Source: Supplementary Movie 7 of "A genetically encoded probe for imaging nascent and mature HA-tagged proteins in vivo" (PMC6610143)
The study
The authors build a genetically encoded antibody fragment ("frankenbody", FB) against the short HA epitope and test it as a live-cell probe for HA-tagged proteins, including chains still being made by ribosomes.

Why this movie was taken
It pairs the new probe with an existing one, the SunTag antibody fragment, to image two mRNA species at once. Living human U2OS cells were co-transfected with two reporter and two probe plasmids. FB-mCherry (magenta) binds the HA repeats on the KDM5B reporter, a nuclear protein; Sun-GFP (green, its own HA epitope removed) binds the SunTag repeats on the kif18b reporter. Each probe can bind nascent or finished tagged protein and also exists unbound; the mRNAs themselves are not labelled. No drug was added. Single merged panel, from 13 planes 0.5 µm apart per time point, with red and green taken alternately; one frame every 2 s for 3 min 18 s (clock printed). Field 66.56 µm wide; scale bar 10 µm.

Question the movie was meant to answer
Where do the two probes' signals appear in the same living cell, how do they move, and how do they relate to each other in space?

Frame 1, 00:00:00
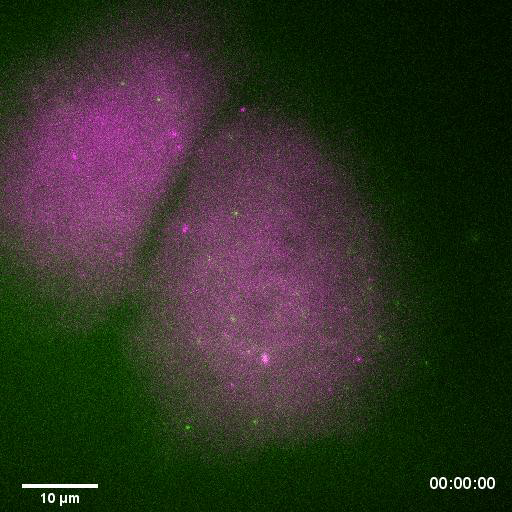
Two neighbouring U2OS cells are using their own ribosomes to translate two reporter mRNAs. As a ribosome makes the KDM5B chain, the HA repeats emerge and bind FB-mCherry; SunTag repeats on the kif18b chain bind Sun-GFP. Several ribosomes on one mRNA hold many tagged chains together, so in other work with such probes a translating mRNA appears as a bright, diffraction-limited spot above the haze of free probe. Finished chains leave, and mature KDM5B is expected to enter the nucleus. The test is whether the two probes mark separate translation sites in one cell, or sites that share a location and travel together.

At the start, both cells contain a diffuse FB-mCherry pool, stronger in one, probably reflecting uneven plasmid uptake. This pool must mix unbound probe with probe on finished KDM5B. In the brighter cell it is densest over an oval about 17 µm across where Sun-GFP haze is thinner, probably the nucleus, which fits import of finished KDM5B; the dimmer cell shows no such contrast. Above it, each cell holds bright FB-mCherry puncta and separate, mostly fainter Sun-GFP puncta, so both probes work in the same cell. These are candidate translation sites: in the study's companion movie, most FB-mCherry puncta vanish within about a minute of puromycin, which releases nascent chains. Most puncta do not pair. The exception is the brightest FB-mCherry punctum, low in the dimmer cell, which holds Sun-GFP at the same place and looks broader than its neighbours; it could be a shared site, an aggregate or an autofluorescent granule. Motion cannot yet be judged.

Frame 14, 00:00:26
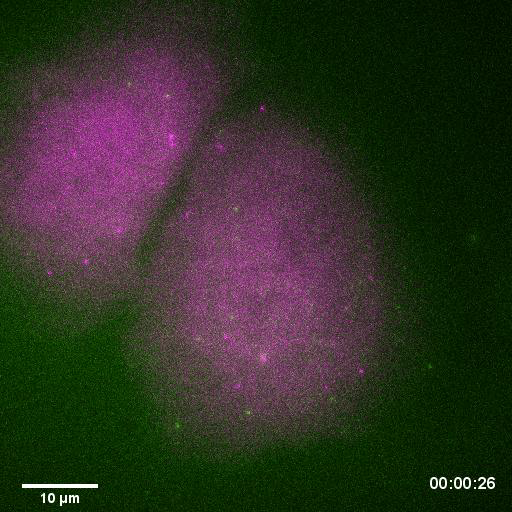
The translating complexes probably jostle individually through crowded cytoplasm. Both kinds of spot survive for 26 s, as large, slow assemblies should. The FB-mCherry spot at the upper edge of the dimmer cell lingers for about 10 s, then shifts roughly 2.5 µm, while another facing the neighbouring cell moves about 2 µm early and then mostly hovers. Sun-GFP spots at the lower margin creep only 1 to 1.5 µm. Such displacements fit diffusion with temporary confinement, although brief motor-driven transport remains possible.

No bright FB-mCherry spot travels with a Sun-GFP spot, which favours separate KDM5B and kif18b sites. The one exception to separation stays put: the broad mixed spot low in the dimmer cell keeps its Sun-GFP signal while its FB-mCherry signal falls by about a third, so it now looks paler. A neighbouring pure FB-mCherry spot shows no comparable steady loss. In the brighter cell, two FB-mCherry spots approach until unresolved, perhaps only a chance encounter. The diffuse pools barely change, so no obvious redistribution of mature protein occurs.

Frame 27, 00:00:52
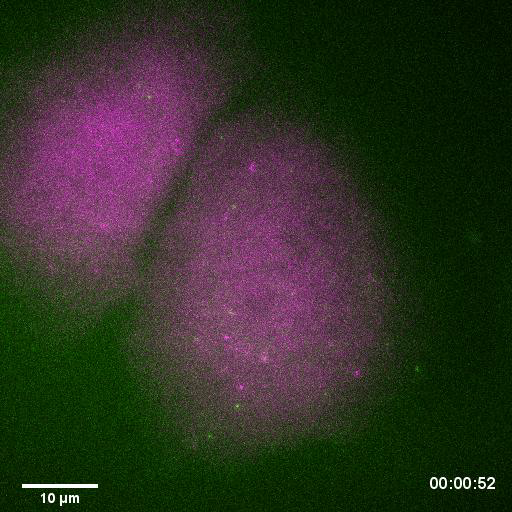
Some translating complexes probably switch from confined jostling to directed travel, since one FB-mCherry spot now moves further and straighter than so large an assembly should by diffusion. This spot, at the upper edge of the dimmer cell, creeps inward about 2 µm until 40 s, then runs roughly 6 µm deeper in 12 s, near 0.5 µm/s. Freely diffusing polysomes of another mRNA, ASPM, at about 0.04 µm²/s, would typically cover only 1 to 2 µm in that time, whereas those in directed, motor-compatible motion moved at 0.25 to 1.5 µm/s (PMC7921559). A microtubule motor, perhaps dynein, could do this, but one run cannot prove it. The FB-mCherry spot facing the neighbour also drifts inward, about 5 µm, and a lower-margin Sun-GFP spot slides about 4 µm. Other spots low in the dimmer cell hardly move, probably tethered or caged.

The inward-drifting FB-mCherry spot, now fainter, ends within about 2 µm of a nearly still Sun-GFP spot without joining it, again favouring independent sites. The pale stationary spot still carries both probes at one place. In the brighter cell, the merged FB-mCherry pair separates again but stays close, so the two had not fused.

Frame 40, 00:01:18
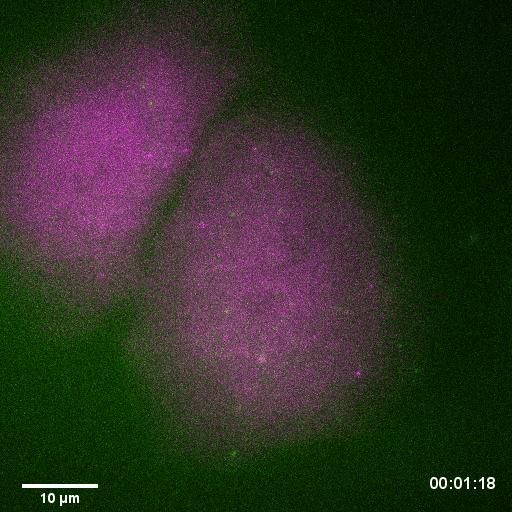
The translating complexes part company this time, strengthening the case that KDM5B and kif18b are made on independent mRNAs. The FB-mCherry spot that neared a quiet Sun-GFP spot comes within about 1 µm of it at 56 s. It then drifts away, ending about 4 µm off while its neighbour barely moves, so the approach was probably a chance encounter. In the brighter cell, the close FB-mCherry pair separates to nearly 5 µm.

The spot that ran inward pauses until about 60 s, then returns 2 to 3 µm toward the upper margin. This reversal weakens my suggestion of sustained dynein transport; opposing motors, cytoplasmic flow or diffusion remain possible. A Sun-GFP spot slides about 4 µm along the lower margin, whereas the pale spot stays put. Its mixed signal persists, but without travel, physical linkage remains untested.

One low FB-mCherry spot fades early and a nearby Sun-GFP spot late, through chain release, bleaching or leaving the imaged depth.

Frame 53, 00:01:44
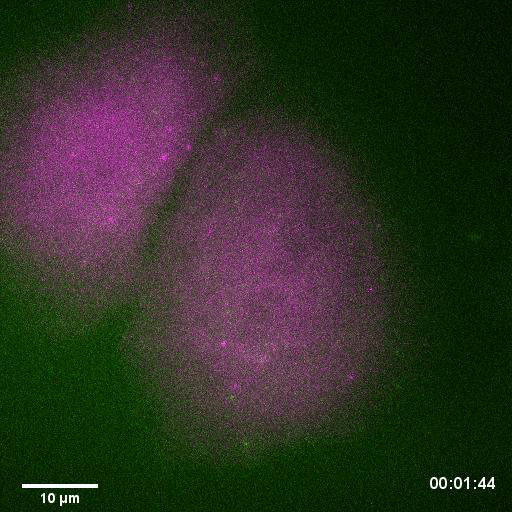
The translating complexes still behave as separate mRNAs, each held in its own patch of cytoplasm between short excursions. The FB-mCherry spot that reversed earlier comes within 2 to 3 µm of the upper margin of the dimmer cell by about 1:26, hovers, drifts back inward and is lost by 1:44, which fits wandering better than sustained motor transport. A lower-margin Sun-GFP spot also doubles back, with a quick shift of about 3.5 µm near 1:34. By contrast, the Sun-GFP spot left behind by its FB-mCherry neighbour stays put.

A new pairing deserves watching: low in this cell, a Sun-GFP spot holds still until 1:36, moves about 2 µm, and ends roughly 1.5 µm from an FB-mCherry spot. They remain resolved, so proximity does not show linkage.

Nearby, an FB-mCherry spot visible since the start dims around 1:38 and more than doubles in brightness within 6 s. A chain this long takes minutes to make in other work, so the complex probably moved into better focus. The pale spot and two quiet Sun-GFP spots in the brighter cell dim, but bleaching or defocus could explain this without ribosome run-off.

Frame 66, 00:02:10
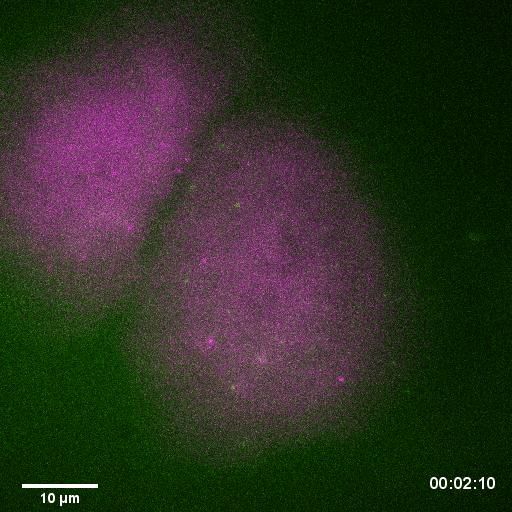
The translating complexes continue to alternate between confinement and short excursions, and both probes show this independently. In the dimmer cell, an FB-mCherry spot facing the neighbour hovers until about 2:02, then slips nearly 4 µm along the cell in 8 s, a switch that release from a temporary cage or a brief motor run could explain. A Sun-GFP spot a few micrometres away barely moves. In the brighter cell, the FB-mCherry pair closes from about 3.5 to 2 µm, mostly after 2:02, while a nearby Sun-GFP spot holds still. The pair's repeated parting and approach suggests shared local cytoplasm more than stable linkage.

The low mixed pairing lasts: its faint FB-mCherry member stays within about 1 µm of its place while the Sun-GFP spot closes from about 1.7 to 0.8 µm. They never merge, so they could be neighbours caged in one patch; linkage would need them to move together, which has not happened.

An FB-mCherry spot reappears under the upper margin at 1:48 and fades again by 2:10; if it is the one lost earlier, it had probably left focus rather than stopped translating. The pale spot brightens briefly around 1:54 under both probes, as a shift in focus would do, although its FB-mCherry signal is now only about a third of its starting level.

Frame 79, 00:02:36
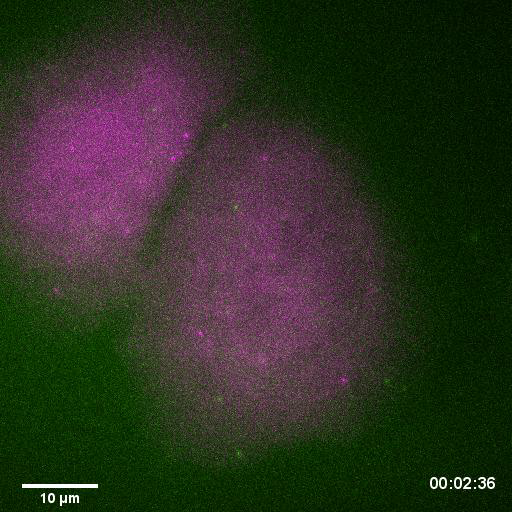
The translating complexes keep exploring separate small territories, and two neighbours under one probe do not move as a unit. In the brighter cell, at least three FB-mCherry spots sit near the edge facing the other cell from 2:14. They shuffle by 2 to 3 µm, and the two clearest end about 3.4 µm apart. With three candidates, some of the partings and approaches I credited to one "pair" could be swaps in identity. A Sun-GFP spot a few micrometres away holds within about 1 µm, so local flow does not carry everything together.

The longest mixed encounter ends in the dimmer cell. The low Sun-GFP spot stays 0.8 to 0.9 µm from its FB-mCherry neighbour until 2:16, then leaves, reaching about 3 µm away by 2:24 and more than 4 µm by 2:36 while the FB-mCherry spot moves only about 1 µm. Proximity lasting over half a minute was therefore not stable linkage.

Low in the brighter cell, another FB-mCherry spot drifts about 2.5 µm toward the margin from 2:18. In the dimmer cell, one FB-mCherry spot stays fixed, as do the pale spot and the inner Sun-GFP spot, probably through tethering or caging. A spot emerges near the upper margin at 2:18, most simply by entering focus.

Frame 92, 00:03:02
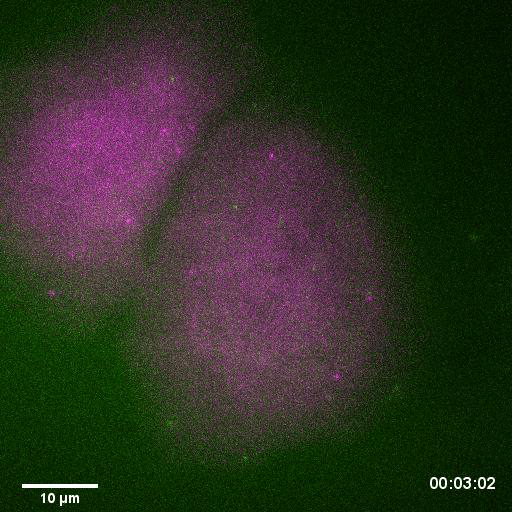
The kif18b sites do most of the travelling now, and they travel without KDM5B companions. In the dimmer cell, the low Sun-GFP spot reaches the lower margin by about 2:44, then appears to slide 6 to 7 µm along it by 3:02, near 0.4 µm/s. That persistence fits motor-driven transport or flow near the cell edge better than free diffusion, although the spot is briefly lost, so its identity is inferred. At the opposite, upper edge of the same cell another Sun-GFP spot moves 4 to 5 µm along the margin from 2:38. No FB-mCherry spot goes with either.

In the brighter cell, a Sun-GFP spot steps about 4.6 µm away from the FB-mCherry cluster near the facing edge. Two of those FB-mCherry spots crowd together and look like one bright spot at 2:44, but are nearly 3 µm apart by 2:48. This was overlap, not fusion, and supports my caution about swapped identities.

The inner Sun-GFP spot remains still, as do several FB-mCherry spots to within about 1 µm, so confinement is local. One low FB-mCherry spot, still clear at 3:00, is indistinct at 3:02; so sudden a change suggests defocus, since run-off of so long a chain should take minutes.

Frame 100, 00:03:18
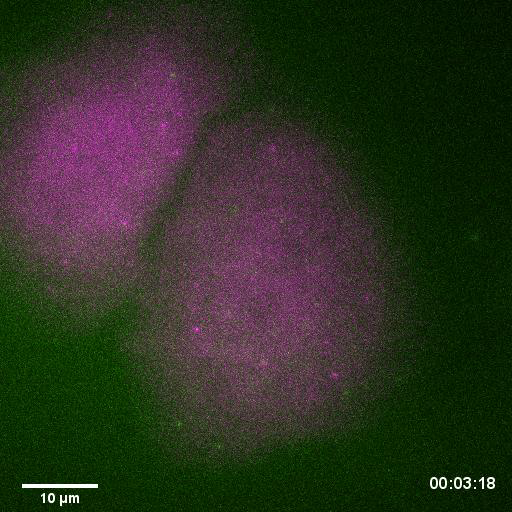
The translating complexes finish as they began, as separate sites that share one cytoplasm. A lower-margin Sun-GFP spot in the dimmer cell hesitates until about 3:08, then moves roughly 3.5 µm along the edge in 10 s, with no FB-mCherry spot beside it. This fits another short excursion, by motor, flow or diffusion. The inner Sun-GFP spot and the FB-mCherry spot near the far lower margin stay within about 1 µm, so local confinement probably persists.

The low FB-mCherry spot that was indistinct at 3:02 is back at 3:04, within about 1 µm of its former place on the side facing the neighbour, and then drifts only about 1 µm. A loss and return within 4 s fits a brief excursion from focus, since new synthesis would be slower. The upper-margin spot abruptly weakens and the inner Sun-GFP spot flickers, so brightness cannot report ribosome load here.

Overall, no mixed pair was seen travelling together, which supports independent KDM5B and kif18b translation sites. The one spot that held both signals never travelled, so it neither supports nor breaks this rule. Without an mRNA label or translation inhibitor in these cells, active translation at these spots remains an inference.

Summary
Two neighbouring U2OS cells carry both reporters. FB-mCherry binds HA repeats on KDM5B chains and Sun-GFP binds SunTag repeats on kif18b chains, so an mRNA loaded with several ribosomes should gather many probes into a spot. From 0:00 each cell shows FB-mCherry and Sun-GFP spots above a haze. In the brighter cell the FB-mCherry haze is densest over a nucleus-sized oval where Sun-GFP haze is thin, as expected if finished KDM5B enters the nucleus. FB-mCherry haze falls by roughly 10 to 20% without visible redistribution. The total Sun-GFP signal per frame is almost constant, so it was probably rescaled and its slow trend cannot be read.

The presumed translating complexes alternate between local confinement and short excursions. One FB-mCherry spot moves about 6 µm inward between 0:40 and 0:52, then turns back after 1:00, which weakens the case for sustained motor transport. A Sun-GFP spot appears to travel 6 to 7 µm along the lower margin from 2:44 to 3:02, while another follows the upper edge. Meanwhile an inner Sun-GFP spot in the dimmer cell stays within roughly 1.5 µm of its start. Spots under the two probes sometimes pass close, then separate. Many spots fade or reappear, so brightness cannot report ribosome load.

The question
The movie answers this partly. Both probes mark spots in the same cytoplasm, mostly at separate places, and the spots move independently. Apart from one fixed spot, no clear FB-mCherry spot coincided with a clear Sun-GFP spot in any frame. The best evidence is the encounter at 0:56 to 1:18, the unaccompanied Sun-GFP travel after 2:38, and a low pair that stays 0.8 to 2 µm apart from 1:40 to 2:16 before the Sun-GFP spot leaves. I saw no mixed pair travel together, which fits independent KDM5B and kif18b translation.

Merging depths can create false overlap but cannot create wide separation. In the study's companion movie most FB-mCherry spots vanish within about a minute of puromycin, so such spots are likely nascent chains. In these two cells, active translation and any preferred region for either mRNA remain unproven without an mRNA label or a translation inhibitor.

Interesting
1. The pale spot low in the dimmer cell stays put and carries both signals from 0:00. It looks wider than single spots, and its FB-mCherry signal falls about fourfold while its Sun-GFP signal falls about twofold. It could be a shared translation site, but breadth, immobility and steady loss fit a protein or probe aggregate or an autofluorescent granule better. Confidence is high that it is immobile and mixed, low on its nature. Separate z-stacks, an untransfected cell, an mRNA label and puromycin would distinguish these.

2. Two low FB-mCherry spots in the dimmer cell drift slowly while the inner Sun-GFP spot shows little net movement. The one near the far margin shifts about 3.5 µm, mostly between 1:20 and 1:52. The other sits still until about 1:24, then drifts about 4 µm in 100 s, near 0.04 µm/s, in roughly the same direction. This could be slow cytoskeletal flow or a moving anchor, such as ER. Confidence is moderate because identity is inferred across brief dim frames. Co-imaging ER and microtubules, with nocodazole or an actin inhibitor, would test it.

3. Distinct spots become fewer under both probes, from about eight to four per frame for FB-mCherry and seven to three for Sun-GFP. Loss under both probes makes bleaching or defocus likeliest; loss of ribosomes is possible. Confidence is high in the loss, low in its cause. Repeating with less light and an mRNA label would show whether mRNAs persist without probe signal.

